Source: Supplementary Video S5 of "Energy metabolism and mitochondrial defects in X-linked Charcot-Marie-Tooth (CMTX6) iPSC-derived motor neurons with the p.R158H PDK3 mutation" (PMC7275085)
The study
The authors make induced pluripotent stem cells from a patient with CMTX6, an X-linked form of the inherited nerve disease Charcot-Marie-Tooth, who carries the p.R158H mutation in the kinase gene PDK3. They turn these cells, and an isogenic line in which the mutation was corrected by CRISPR/Cas9, into spinal motor neurons and compare the two, including organelle movement in axons.

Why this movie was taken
It shows the lysosome marker in the untreated patient (p.R158H) motor neurons, at day 32 of differentiation; a separate movie shows the isogenic control. Live cells were stained with 100 nM LysoTracker Deep Red for 45 min, which labels lysosomes, then put in fresh medium. Single greyscale panel with black side bars; bright means more LysoTracker signal. Confocal, 63X, 37 °C, one image every 2 s for 5 min; the printed clock runs from 00:00 to 05:00 (read as min:s). The file has more frames than were acquired, so some repeat. Scale bar 50 µm.

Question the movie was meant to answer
How do lysosomes behave along the axons of patient motor neurons: which move, which stay in place, and how fast?

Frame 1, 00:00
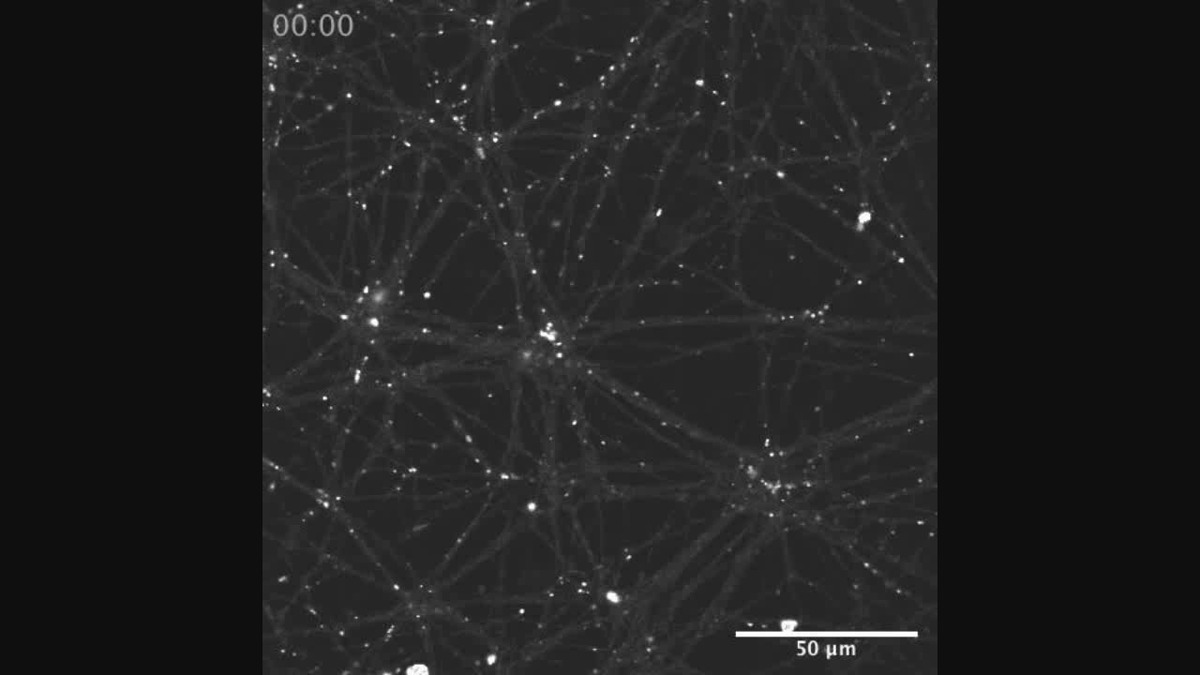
These patient motor neurons have built a dense network of axons and other neurites, many bundled together, with acidic organelles spread along them. LysoTracker collects in compartments acidified by the V-ATPase, so the bright puncta are lysosomes plus, probably, late endosomes and autolysosomes; the faint dye background traces the neurites. In neurons generally, kinesins carry these organelles outward along microtubules, while dynein returns maturing, cargo-laden ones to the cell body, where much degradation occurs. Both motors and the proton pump consume ATP. PDK3 inhibits pyruvate dehydrogenase, and in other work p.R158H makes the kinase overactive, limiting pyruvate's entry into mitochondrial metabolism. The experiment therefore probes whether lysosome traffic persists in these neurons.

At the start, lysosomes are plentiful and still acidic enough to hold dye. Most are separate small puncta strung along thin neurites and bundles, while brighter clusters sit where several bundles converge. Those hubs probably contain cell bodies or dense neurite crossings, but without a soma marker I cannot tell which, nor assign anterograde or retrograde direction. The few much larger bright bodies could be lysosome aggregates or dye-loaded debris. A single frame cannot separate moving, paused and anchored lysosomes, and only the isogenic control can show whether this distribution reflects the mutation.

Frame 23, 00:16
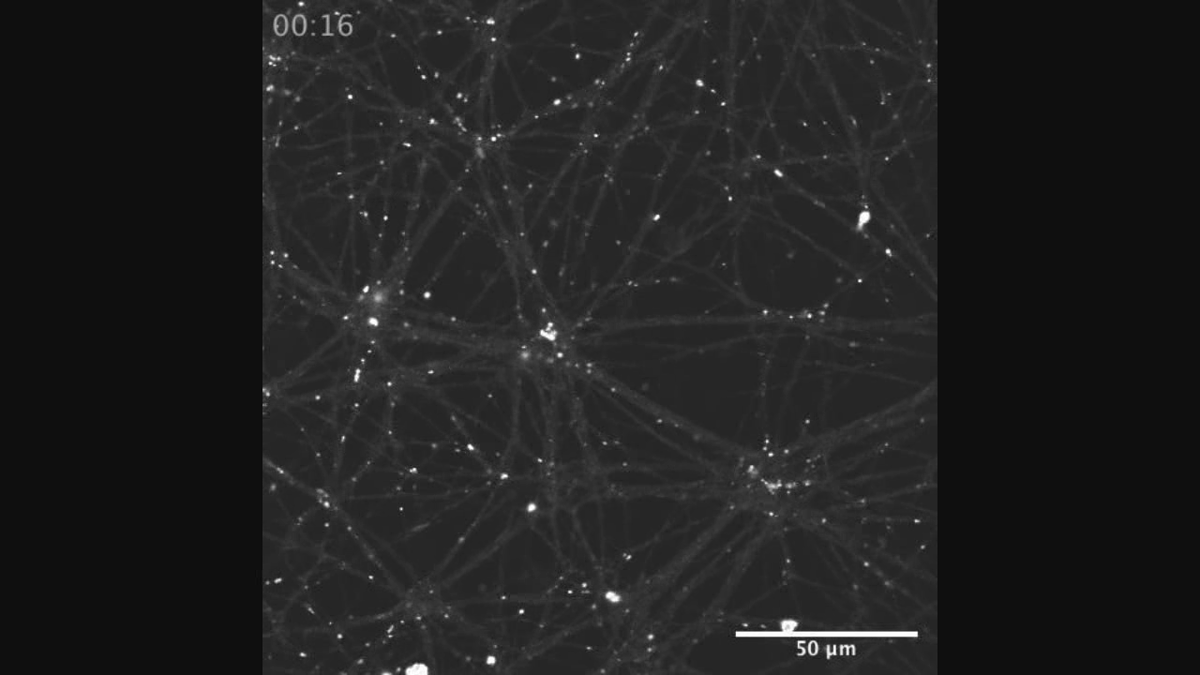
The patient neurons are still transporting lysosomes, some of them fast. Within 16 s, many small LysoTracker puncta change position along thin neurites and bundles while the neurites and hubs hold still, so drift of the whole culture cannot explain it. On the long bundle to the right of the central hub, one runs about 13 µm toward the hub in 10 s (near 1.3 µm/s). On the neurite above it, leading away from the arched neurite, another keeps going for the whole interval, about 18 µm (near 1.2 µm/s). Above the left hub, a third holds until about 00:04, then covers roughly 14 µm toward that hub. Motors are probably carrying these organelles along microtubules, which would mean at least some local ATP supply and working tracks despite the PDK3 mutation.

Other lysosomes stay put: the bright cluster at the central hub, several isolated puncta and the largest bodies barely move. They could be tethered, paused, held in crowded regions or, for the largest, debris. Dim puncta look alike and can pass one another, so some disappearances may be focus changes.

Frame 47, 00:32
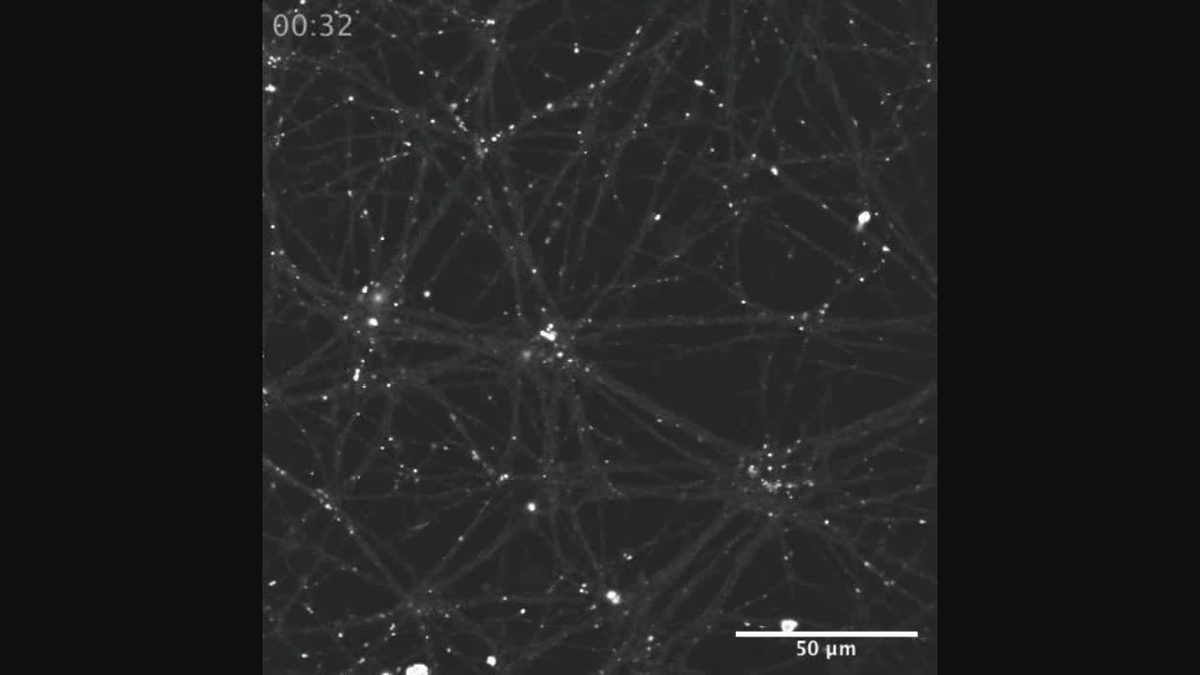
The patient neurons keep moving some lysosomes while holding others in place, and the moving ones do not share a pace. On the neurite above the left hub, what looks like a single punctum heads toward the hub, covering about 5 µm in 16 s with near-pauses between steps (roughly 0.3 µm/s net). On the oblique neurite above the upper junction, a brighter one only creeps about 2 µm toward the junction. Such stop-and-go travel is typical of lysosomes in other neurons, where motors detach, oppose one another or meet obstacles. Here the cause of the pauses is a guess, and so is a dynein-driven return, because the hubs are not proven to be somata.

The lower-right hub has rearranged its small puncta, although crowding prevents matching individuals. The central cluster, the bright pair below the left hub and the largest bodies remain fixed, now across two intervals, which favours docking, crowding or, for the largest, debris over brief pauses.

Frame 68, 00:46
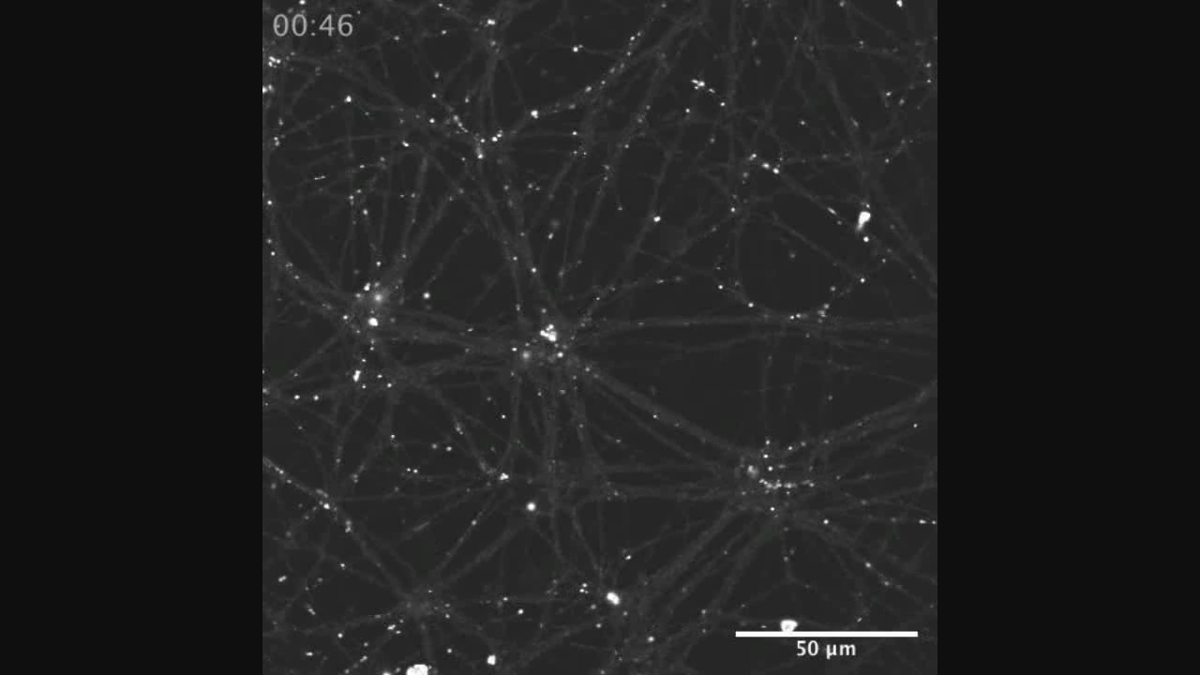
Some lysosomes are now making the long, sustained runs expected of motor-driven transport. On a fine neurite left of the upper junction, one elongated LysoTracker-positive organelle travels away from the junction in every successive frame, covering about 21 µm in 14 s (roughly 1.5 µm/s) with no obvious pause. That is several times faster than the earlier stop-and-go movers and close to the 1.4-1.6 µm/s reported for fast axonal cargo in zebrafish (PMC3585007). Its stretched shape could be a tubular lysosome, closely spaced vesicles or motion during the scan.

Below the left hub, one lysosome comes from the hub side and draws level with a nearly still neighbour by about 00:36. It halts beside it until 00:40, then runs on toward the edge of the field at about 1.1 µm/s, while the neighbour only creeps. Two organelles side by side can therefore be in different states, probably through differences in motor engagement, though they may lie on separate axons. The bright organelle above the upper junction keeps creeping toward it, about 4 µm.

The central cluster and largest bodies remain in place. The mutation clearly does not abolish fast transport, but these examples cannot show whether it is reduced.

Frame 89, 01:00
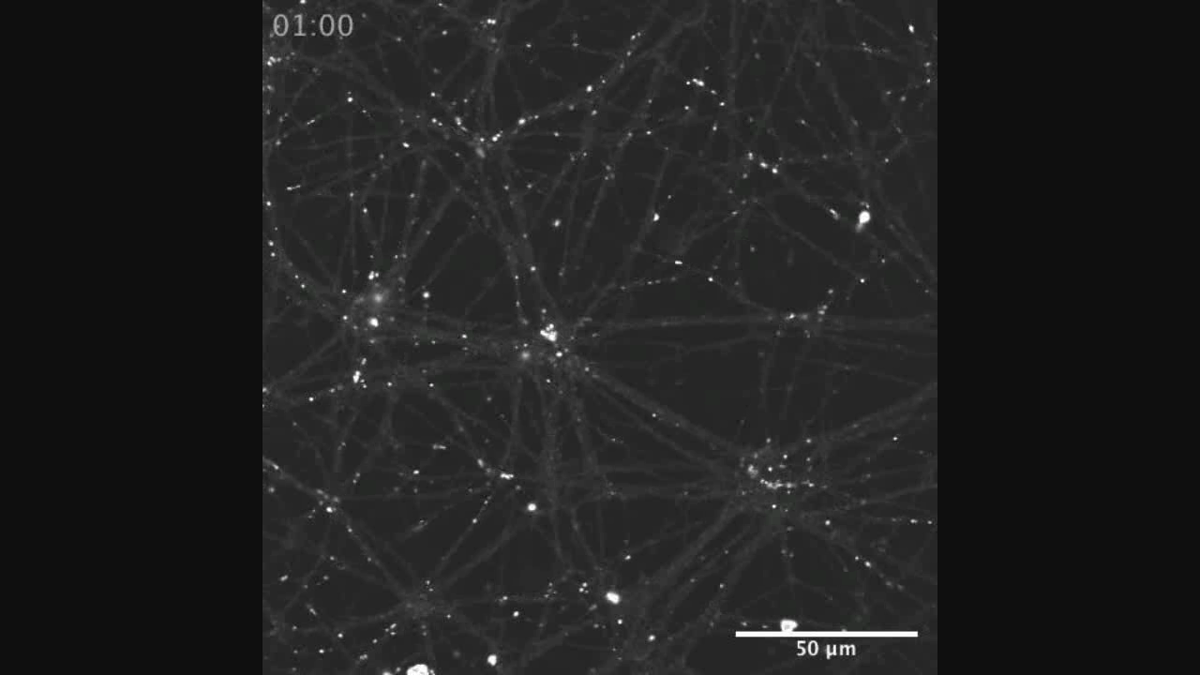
The fast run did not last. The elongated lysosome on the fine neurite left of the upper junction kept heading away for about 6 s, covering some 7-8 µm, then stalled from about 00:52. A second lysosome runs up the same strand behind it, about 16 µm in 8 s (near 2 µm/s), and also slows where the first has stopped. Two organelles halting at one place favour a local obstacle or poor stretch of track. From 00:56 they are too close to follow separately.

Another lysosome meanwhile leaves the central hub along the bundle toward the left hub, covering about 14 µm (near 1 µm/s). The bright organelle above the upper junction, after barely moving until about 00:50, advances roughly 4 µm toward it, ending near 0.5 µm/s.

Lysosomes therefore switch between slow and fast states within seconds, so "fast" and "slow" need not be fixed classes. A sudden energy failure seems unlikely, because some organelles gain speed as others lose it. The central cluster, the bright pair below the left hub and the largest bodies have still not moved after a minute, which supports lasting retention.

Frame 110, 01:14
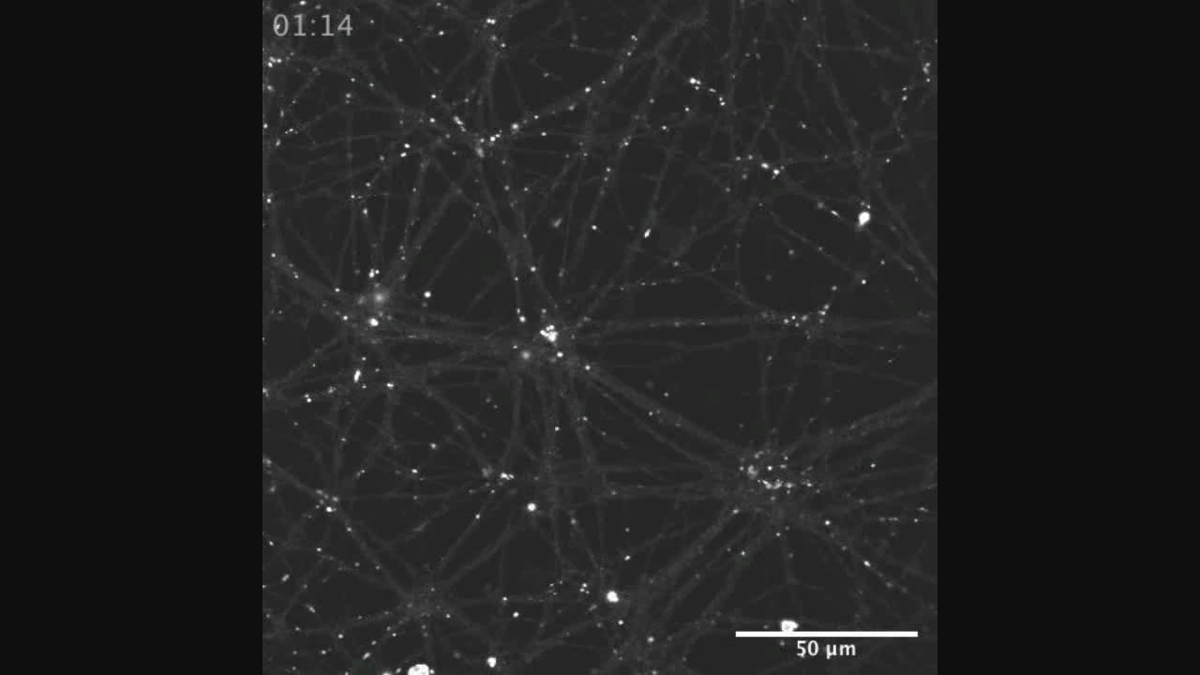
Lysosomes now travel from one hub to another, so a hub is not always the end of a journey. The one that left the central hub along the bundle speeds up, covers about 24 µm in 14 s (near 1.7 µm/s) and reaches the edge of the left hub. Counted from its start near 00:42, it has run more than 40 µm. Leaving one hub and entering another, it cannot be called inward or outward.

A lysosome that had been parked also starts to travel. The bright one on the oblique neurite between the upper junction and the arched neurite holds still until about 01:08, then slides about 5 µm in 6 s (near 0.9 µm/s), roughly toward the central hub. Motors engaging or a tether releasing could trigger this, but the dye reports neither. Nearby, another leaves the arched neurite and covers about 25 µm in 14 s (roughly 1.8 µm/s), slowing after 01:12. The organelle at the upper junction, which had sped up, pauses until about 01:06 and then creeps about 2 µm closer.

The central cluster and largest bodies still do not move, so lasting retention remains likely for them.

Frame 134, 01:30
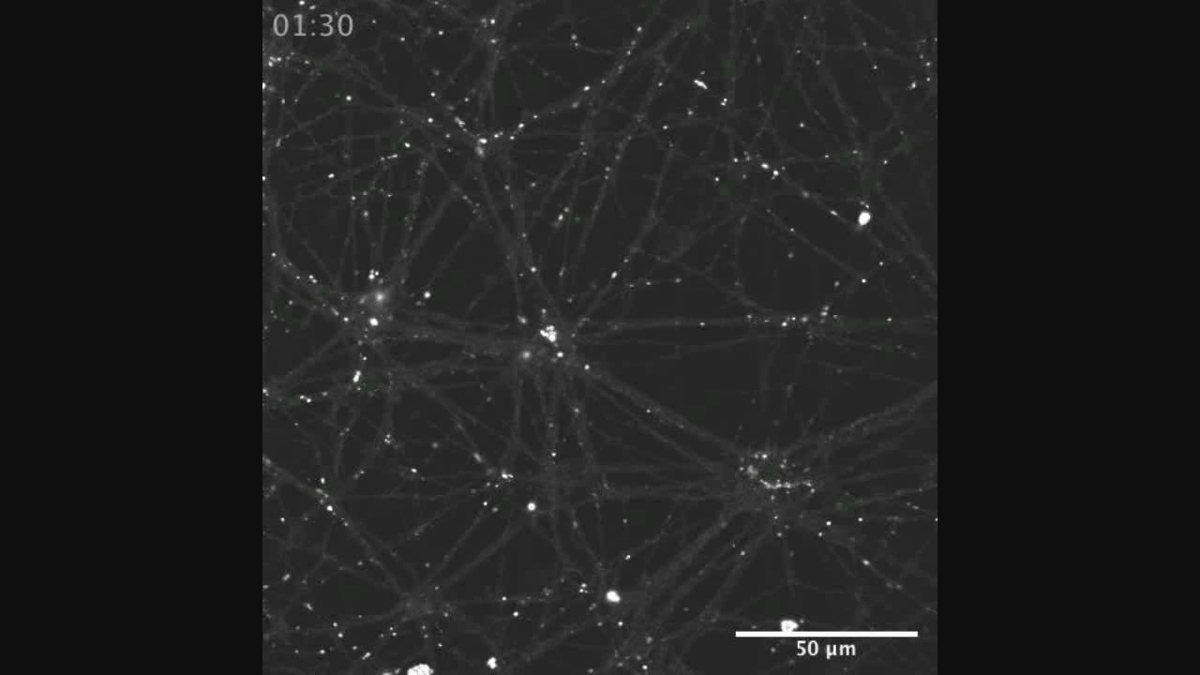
Two lysosomes pass each other head-on, so transport in both directions shares this strand. Left of the upper junction, an elongated organelle runs toward the junction, about 18 µm between 01:16 and 01:22 (near 3 µm/s) and some 33 µm by 01:30. A brighter, rounder one leaves the junction side, speeds up after 01:20 and runs away at about 1.7 µm/s. They meet at about 01:24 and both carry on. In cortical axons LAMP1 organelles average about 2.4 µm/s outward and 1.5 µm/s back (PMC9718525), so both speeds suit motor transport; motion during scanning may exaggerate the first one's length. They may use different microtubules or axons within the strand.

The lysosome released from its pause on the oblique neurite also makes a sustained run: over 16 s it covers about 15 µm toward the central hub (near 0.9 µm/s), with only modest pace changes. A pause need not leave a lysosome incapable of long-range transport.

The central cluster, the bright pair below the left hub and the largest bodies still hold their places.

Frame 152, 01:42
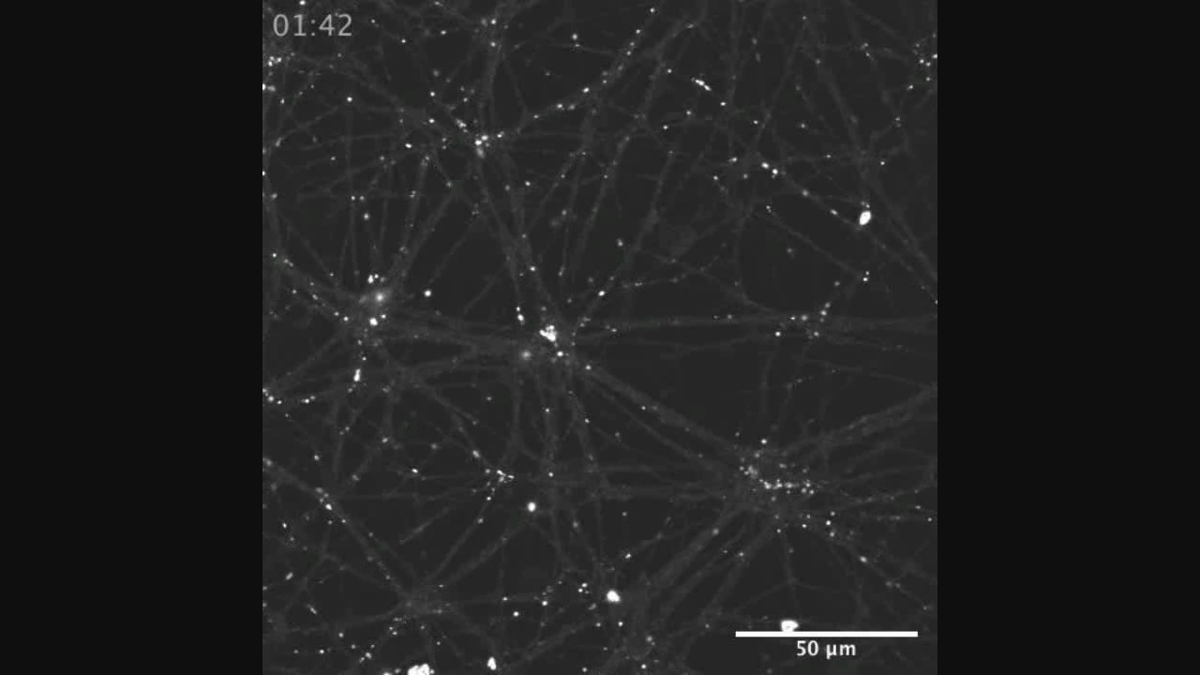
The lysosome travelling from the oblique neurite toward the central hub now loses its run. It covers roughly 6 µm, almost all before 01:36, then nearly stops about 18 µm short of the hub's bright cluster. Reaching that cluster therefore cannot explain the stall. Motor release, opposing motors or a local obstacle are likelier, though the dye reports none of them.

Left of the upper junction, the bright lysosome that had passed the oncoming one keeps running away from the junction, about 13 µm by 01:38 (near 1.6 µm/s), then slows near the field edge, close to where two earlier travellers on this strand had stalled. The repeat hints at a fixed hindrance there. Below the left hub, three small puncta on one neurite shift toward the edge after 01:34; the leader covers about 6 µm in 6 s (near 1.1 µm/s) and the others lag.

Runs continuing on some neurites while one ends on another favour local control over a culture-wide change in energy supply. The central cluster, the bright pair and the largest bodies still hold position.

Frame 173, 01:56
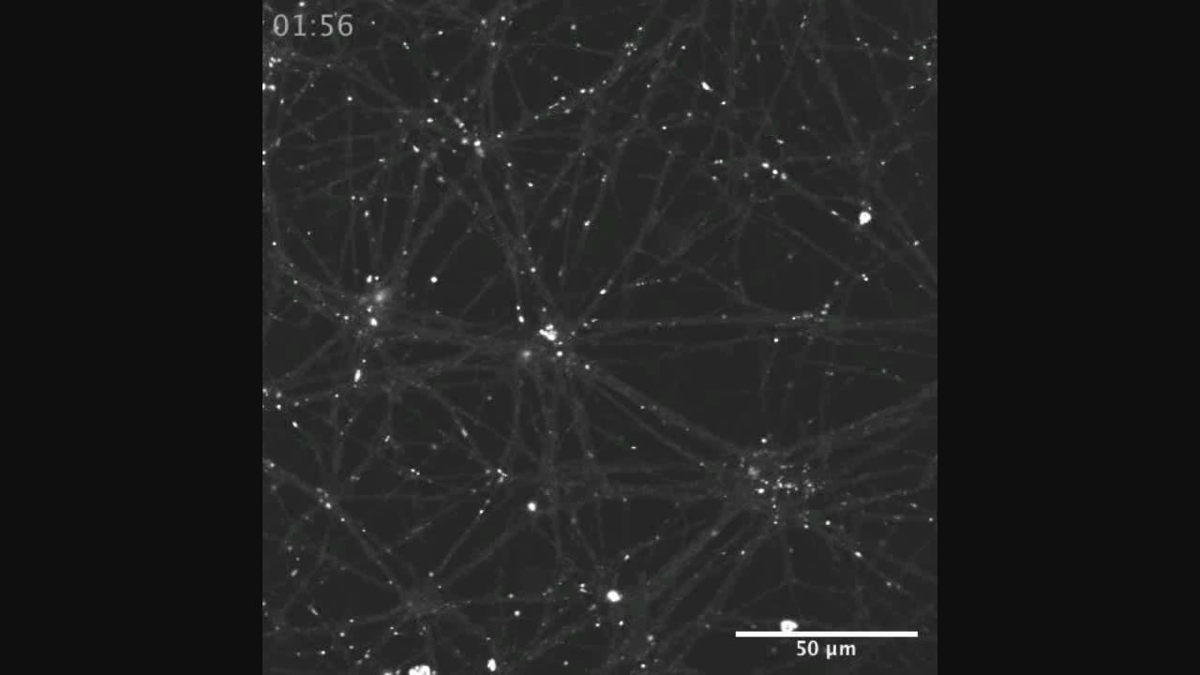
The patient neurons keep using brief, local episodes of lysosome transport rather than one uniform flow. On the faint neurite right of the left hub, an organelle that has been parked since the start now advances away from the hub by about 3 µm until 01:48 (near 0.5 µm/s), then only creeps about 1 µm more. Below and left of the central hub, an elongated lysosome does the reverse: it takes small steps with a pause, about 4 µm by 01:52, then covers nearly 3 µm in the last 4 s (roughly 0.7 µm/s). Changing motor engagement or local obstacles could explain both.

The lysosome that stalled short of the central hub has now stayed nearly still for about 20 s, so pauses after a long run can greatly outlast the run's second-scale speed changes. It may be only paused: an earlier parked organelle restarted.

Small puncta rearrange in the lower-right hub, but crowding hides individual paths. The central cluster, bright pair and largest bodies remain in place, strengthening the case for lasting retention.

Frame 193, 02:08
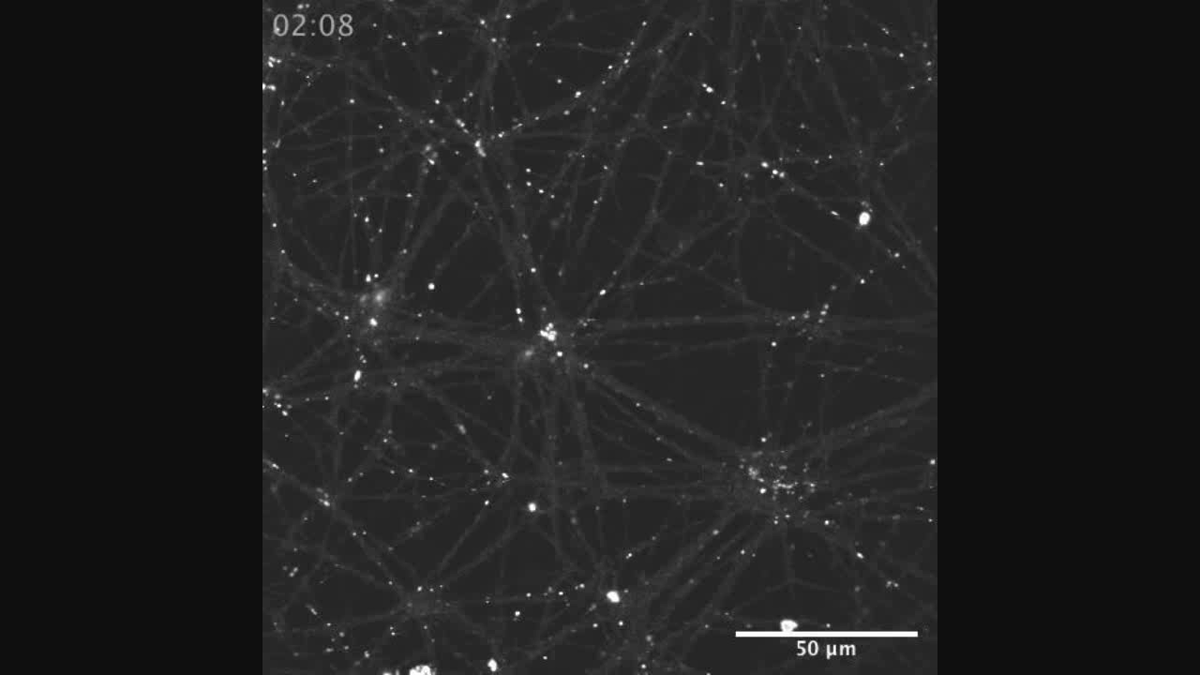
The patient neurons' lysosomes now show both halting and apparent reversal. Near the field edge below the left hub, an elongated lysosome runs about 6 µm toward the edge by 02:00 (near 1.6 µm/s), then stops among other puncta and may slip back slightly. Crowding or motor release could have ended that run.

The organelle on the faint neurite right of the left hub reaches about 5 µm from its original parking place at 01:58, then heads back, about 3.5 µm by 02:04, and edges nearly 1 µm out again by 02:08. In other cells, kinesin and dynein can sit on the same lysosome (PMC9452499), so a switch between them would explain this. Recoil of a stretched tether, or a small sideways shift of the neurite, remains possible.

The lysosome stalled short of the central hub has now paused for over 30 s, while puncta on the strand right of the upper junction spread into a new spacing. Its stall therefore looks local. The central cluster and largest bodies still hold position.

